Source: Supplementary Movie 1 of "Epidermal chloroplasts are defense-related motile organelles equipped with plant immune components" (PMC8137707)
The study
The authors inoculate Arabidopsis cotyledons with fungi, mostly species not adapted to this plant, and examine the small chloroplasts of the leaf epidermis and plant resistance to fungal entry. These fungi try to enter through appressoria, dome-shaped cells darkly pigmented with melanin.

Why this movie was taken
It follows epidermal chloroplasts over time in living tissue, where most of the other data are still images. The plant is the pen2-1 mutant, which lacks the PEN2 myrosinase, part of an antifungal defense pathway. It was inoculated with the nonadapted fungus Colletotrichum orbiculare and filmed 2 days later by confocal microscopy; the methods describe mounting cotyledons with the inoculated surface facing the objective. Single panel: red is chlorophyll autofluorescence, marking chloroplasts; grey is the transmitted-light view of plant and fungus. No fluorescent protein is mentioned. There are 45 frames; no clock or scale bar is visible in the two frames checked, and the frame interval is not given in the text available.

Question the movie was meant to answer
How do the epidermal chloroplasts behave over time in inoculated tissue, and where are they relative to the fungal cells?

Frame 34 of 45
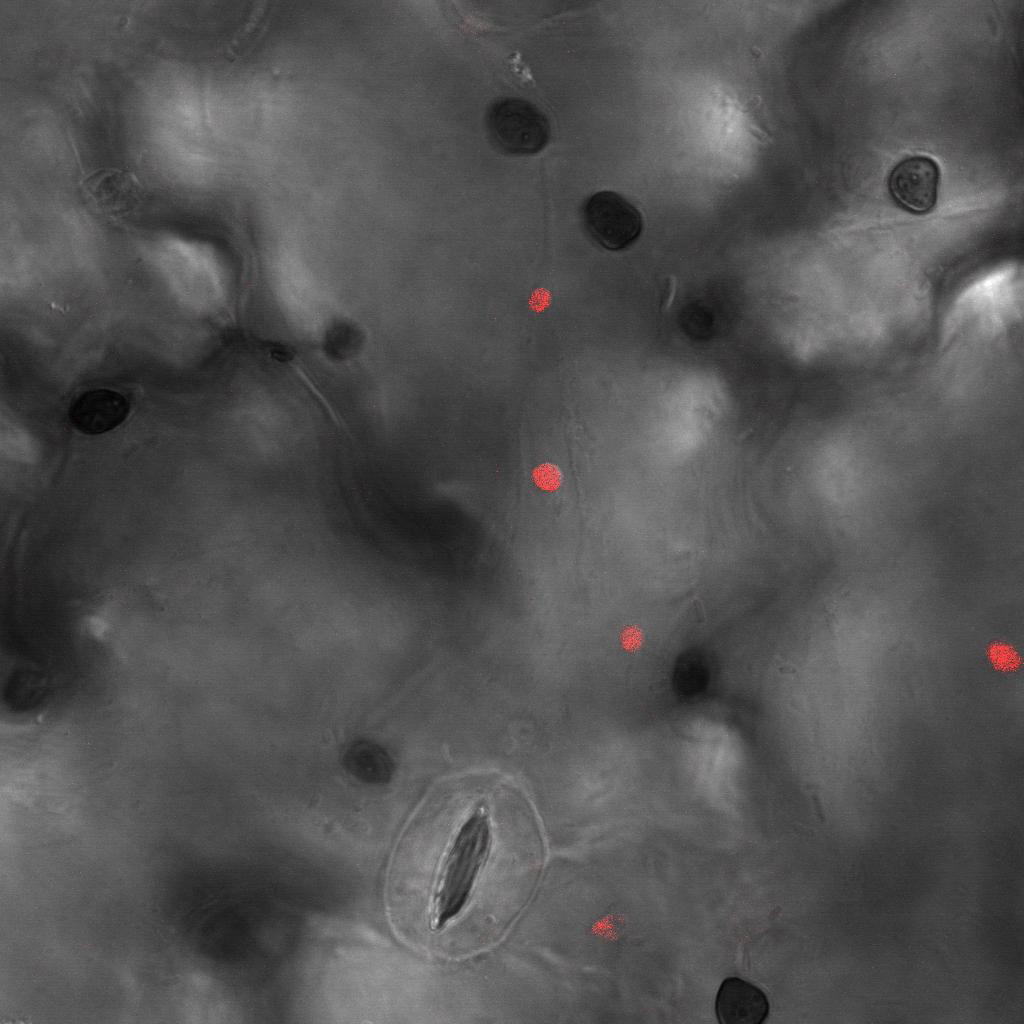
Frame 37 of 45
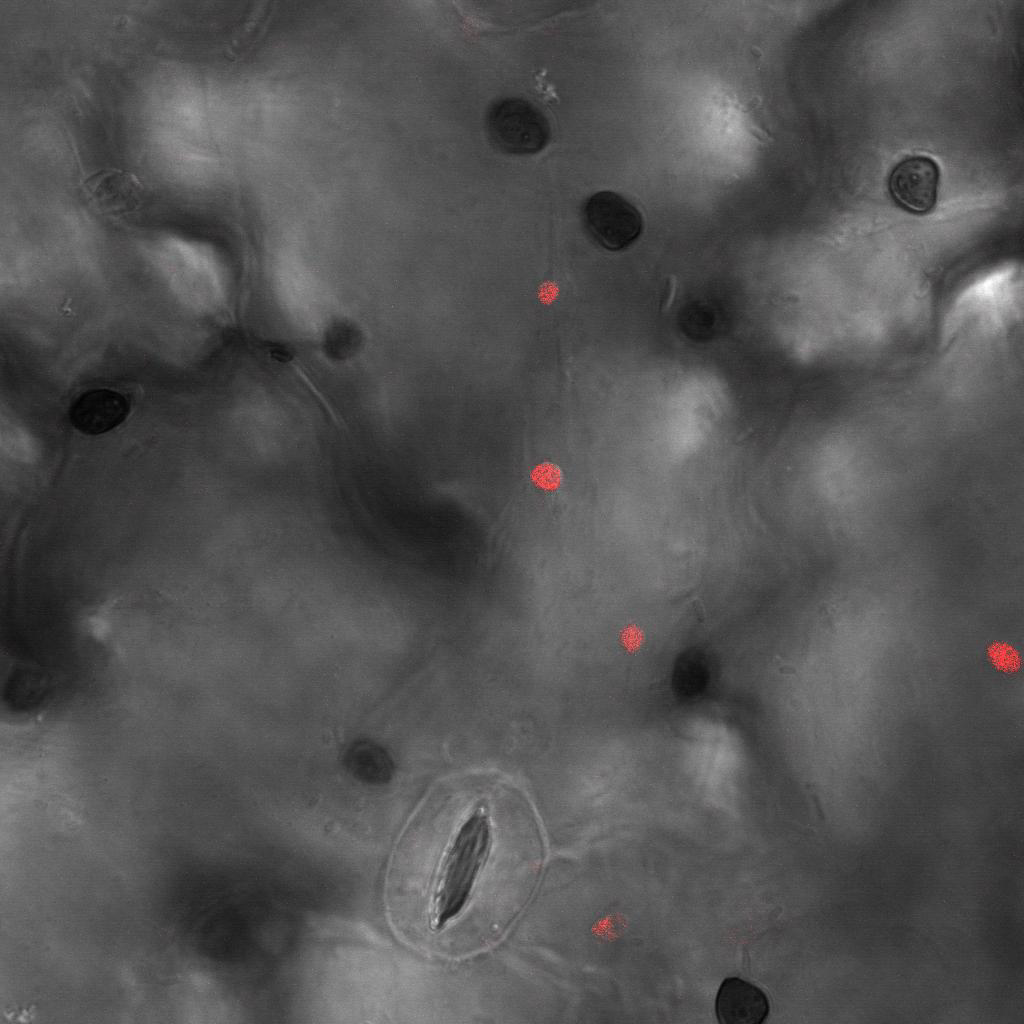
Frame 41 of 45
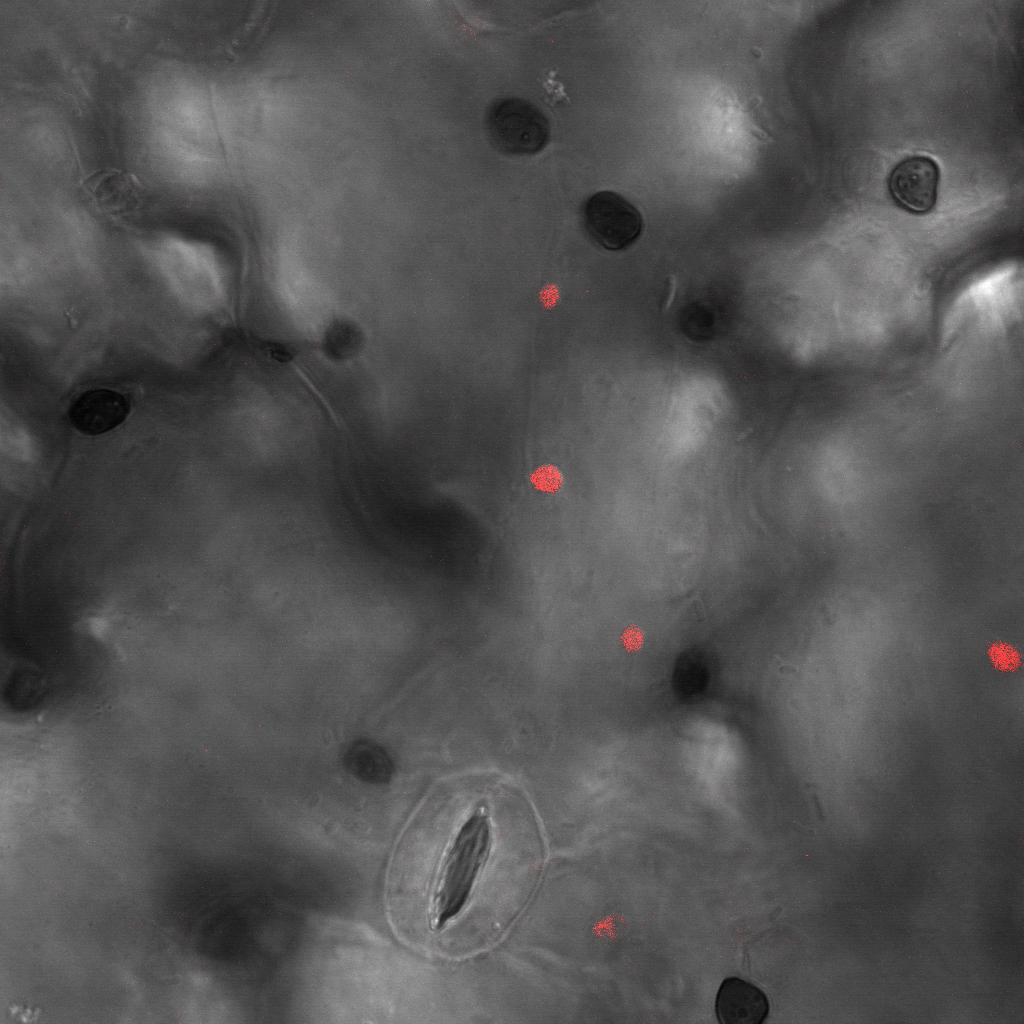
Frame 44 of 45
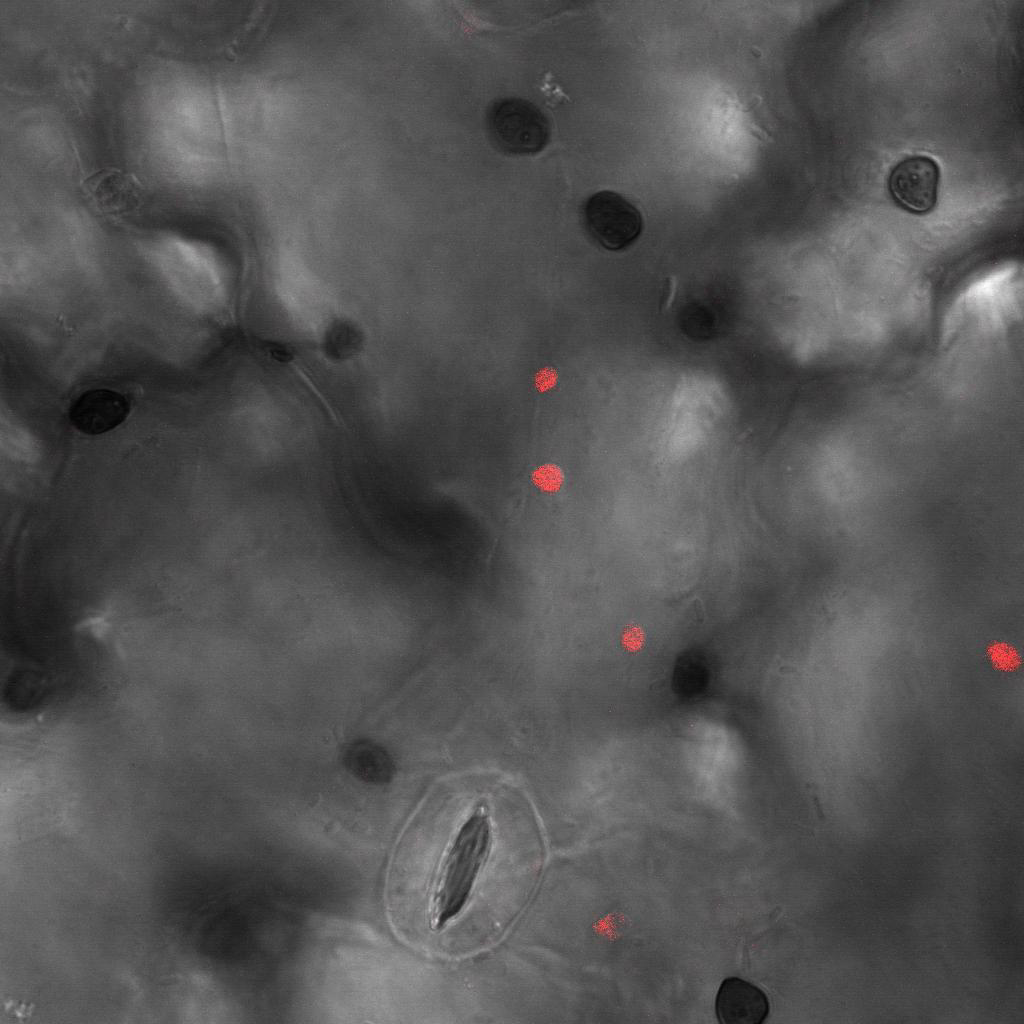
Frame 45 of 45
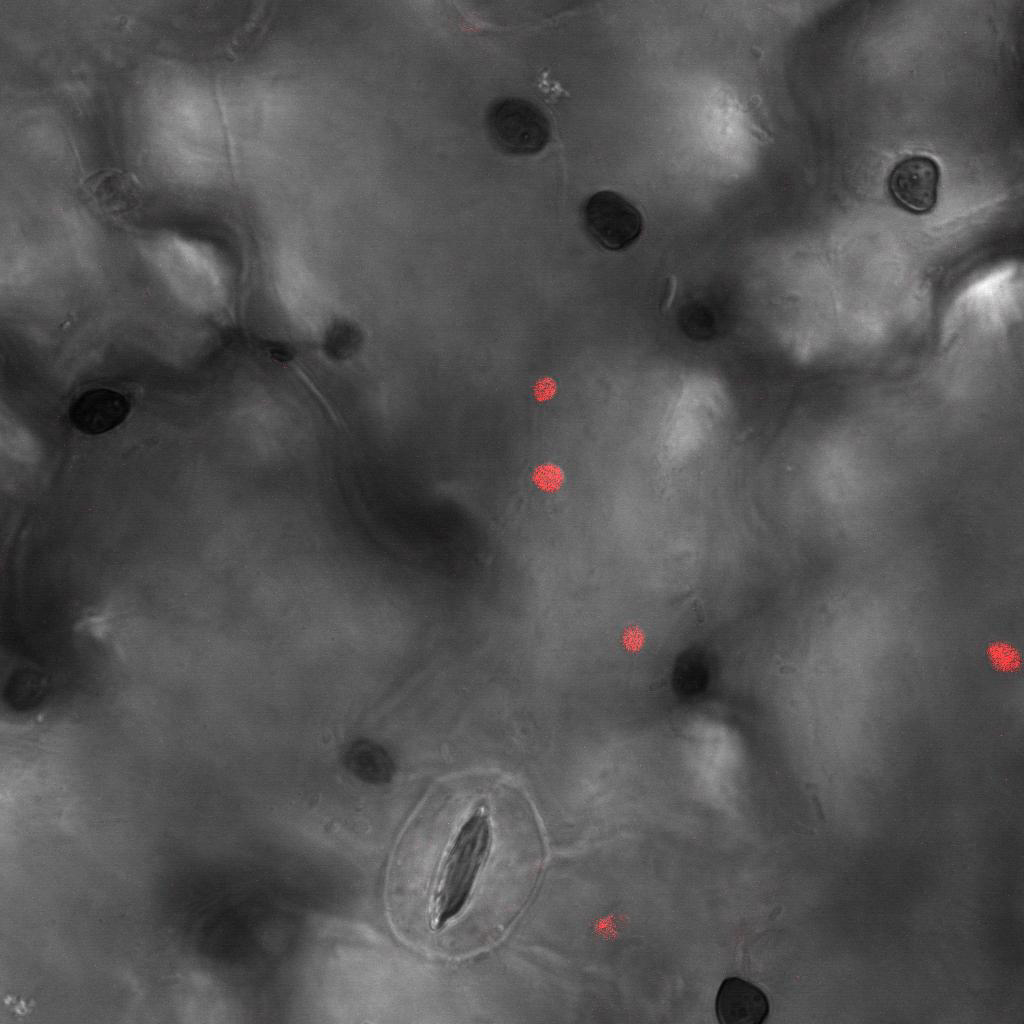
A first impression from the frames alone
A depth excursion immediately precedes the fast reversal. Seen: the chloroplast fades while its neighbours stay bright, reappears at frame 41, and then makes the fastest run of the movie in the opposite direction, speeding up before it slows. Outward travel took over 30 frames; a little over three diameters were undone in about three. Established: chloroplast movement in plants is largely actin-dependent. Inference: the chloroplast may have changed depth, met an oppositely oriented bundle or stream, and switched track. A slow run out and a fast run back suggest different transport modes, not one track run in reverse. Release of a stromal tether is an alternative, though the faster middle step and the immobile partner do not favour simple recoil.

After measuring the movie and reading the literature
Chloroplast fades from view, then darts back
In one fungus-inoculated leaf skin cell, one small chloroplast that had crept forward for about a minute faded from the imaged plane for a few seconds and then ran back about 13 micrometres at up to 3 micrometres per second, an ordinary speed for plant cytoplasm; it was seen once, so a link between the fading and the reversal is unproven.

Leaf skin cells of Arabidopsis hold a few small chloroplasts that come to the surface when a fungus tries to enter. In this movie one of them leaves a larger neighbour, creeps up the field, fades, and comes back fast. This is one event in one chloroplast. Nothing in the movie labels depth, actin or stroma, so cause and mechanism are untested.

What is seen holds. The chloroplast loses three quarters of its red signal between frames 33 and 40 and its outline shrinks, while neighbours stay steady; it recovers in two to three frames. It turns as it brightens and runs back with steps of 7, 31, 38, 15 and 10 pixels, against at most 12 outward. Drift, splicing and timing do not explain this. Supplementary Fig. 7 gives clock and scale: the outward creep averages 0.35 um/s, the return peaks at 3.2 um/s and covers 13 um in 8 s, undoing two thirds of the outward path.

A depth change is the natural reading of a local, reversible fade in a confocal slice, but transmitted-light contrast did not confirm it independently. The chloroplast also shifts sideways by 2 um while fading, and a strand of cytoplasm lies beside it at frames 37-39. I first suspected that strand as trigger. The control went against it: the same junction passed the partner with stronger activity and left it in place and bright, the mobile chloroplast met more strand activity at frames 12-15 without turning, and strand activity does not correlate positively with the return. I keep a general change of track (about 65%) and drop the trigger to about 20%.

The speeds are ordinary: epidermal chloroplasts average 0.39 um/s, and 2.5 um/s is a normal maximal streaming speed in onion. Faster return does not prove a second transport mode. Recoil of a tether to the neighbour (15%) is not excluded, since rapid stromule retraction and pulling of chloroplasts are documented.

Repetition is weak. An earlier shallow dip precedes a small backward drift, but two dips make no rule. In Movie 8 chloroplasts dim, and one turns slowly, with no fast run: 0 of 1.

The paper shows this chloroplast as an example of rapid movement, and its last panels show the return; the fade falls between panels and is not discussed. Figs 1, 2 and 6 show stills and counts only. Reversals on actin are known for mitochondria and detachment into streams for Chara chloroplasts. What remains new is one measured fade before one turn.

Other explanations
1. Recoil of a stretched stromule, membrane or strand tether to the partner: 15%. For: return heads straight to the partner, slows before it, undoes 67% of the path. Against: speed rises over three steps before falling, where overdamped release should be fastest first (weak at 1.57 s sampling); partner stays within about 2 px. Not excluded; needs a stroma marker.
2. Same track, ordinary stop-and-go movement, dip coincidental: 15%. For: pauses at frames 28-30 and 33-35 without dimming; only one large event; in Movie 8 chloroplasts dim with no fast run. Against: the dip lasts up to the turn and recovers as the run starts.
3. Focus, frame-rate or splice artefact: <2%.
4. Quenching or shading instead of depth: about 3%; area shrinks with intensity and recovers in two to three frames.
5. Fungal repulsion: <3%, untested; the paper reports no specific accumulation at entry sites, and there is no uninoculated movie.

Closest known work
Nearest: PMC8137707 (source; opened in passages and figures): this same chloroplast shown as moving. Left as new: only the measured fade before the turn and the speeds of one run.
PMC10726010 (opened in passages): Arabidopsis epidermal chloroplasts average 0.39 um/s with high variability, ER contacts; same organelle and speed scale, no depth-reversal analysis.
PMC3953408 (opened in passages): root hair mitochondria turn round on circular actin bundles (19), reverse on straight cables (11) or with no visible bundle (12) within 16 s; same kind of reversal, other organelle and cell.
PMC12086157 (opened in passages): Chara chloroplasts detach, ride subcortical streaming and re-anchor; nearest depth/two-mode analogue, an alga.
PMC5815851 (opened in passages): stromule-directed chloroplast movement, actin anchors, rapid retraction; closest to the tether rival, N. benthamiana.
PMC2504477 (opened in passages): onion epidermis streaming 2.5 um/s mean maximal.
PMC13680970 (opened in passages): direct versus indirect organelle transport in N. benthamiana.
PMC8999904 (opened in passages): review; no reversal kinetics found.
PMC12481158 (not opened): chloroplast-haustorium contact sites.

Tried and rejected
Splice, timing, drift, bleaching, global focus: rejected.
Dim-then-reverse correlation: r = 0.86 at lag two frames, circular-shift p = 0.028, the smallest the 35 shifts allow; four lags tried, two dips, one chloroplast; before the big event r = 0.53. Not evidence of a rule.
Strand junction as trigger: came out against.
Transmitted contrast as a depth readout: inconclusive.
Kymographs for opposite particle flow: no readable streaks.
Replication in Movie 8: dims and a slow turn, no fast run.
Eight searches found no report of depth excursions before epidermal chloroplast reversals; open-access titles and abstracts only.

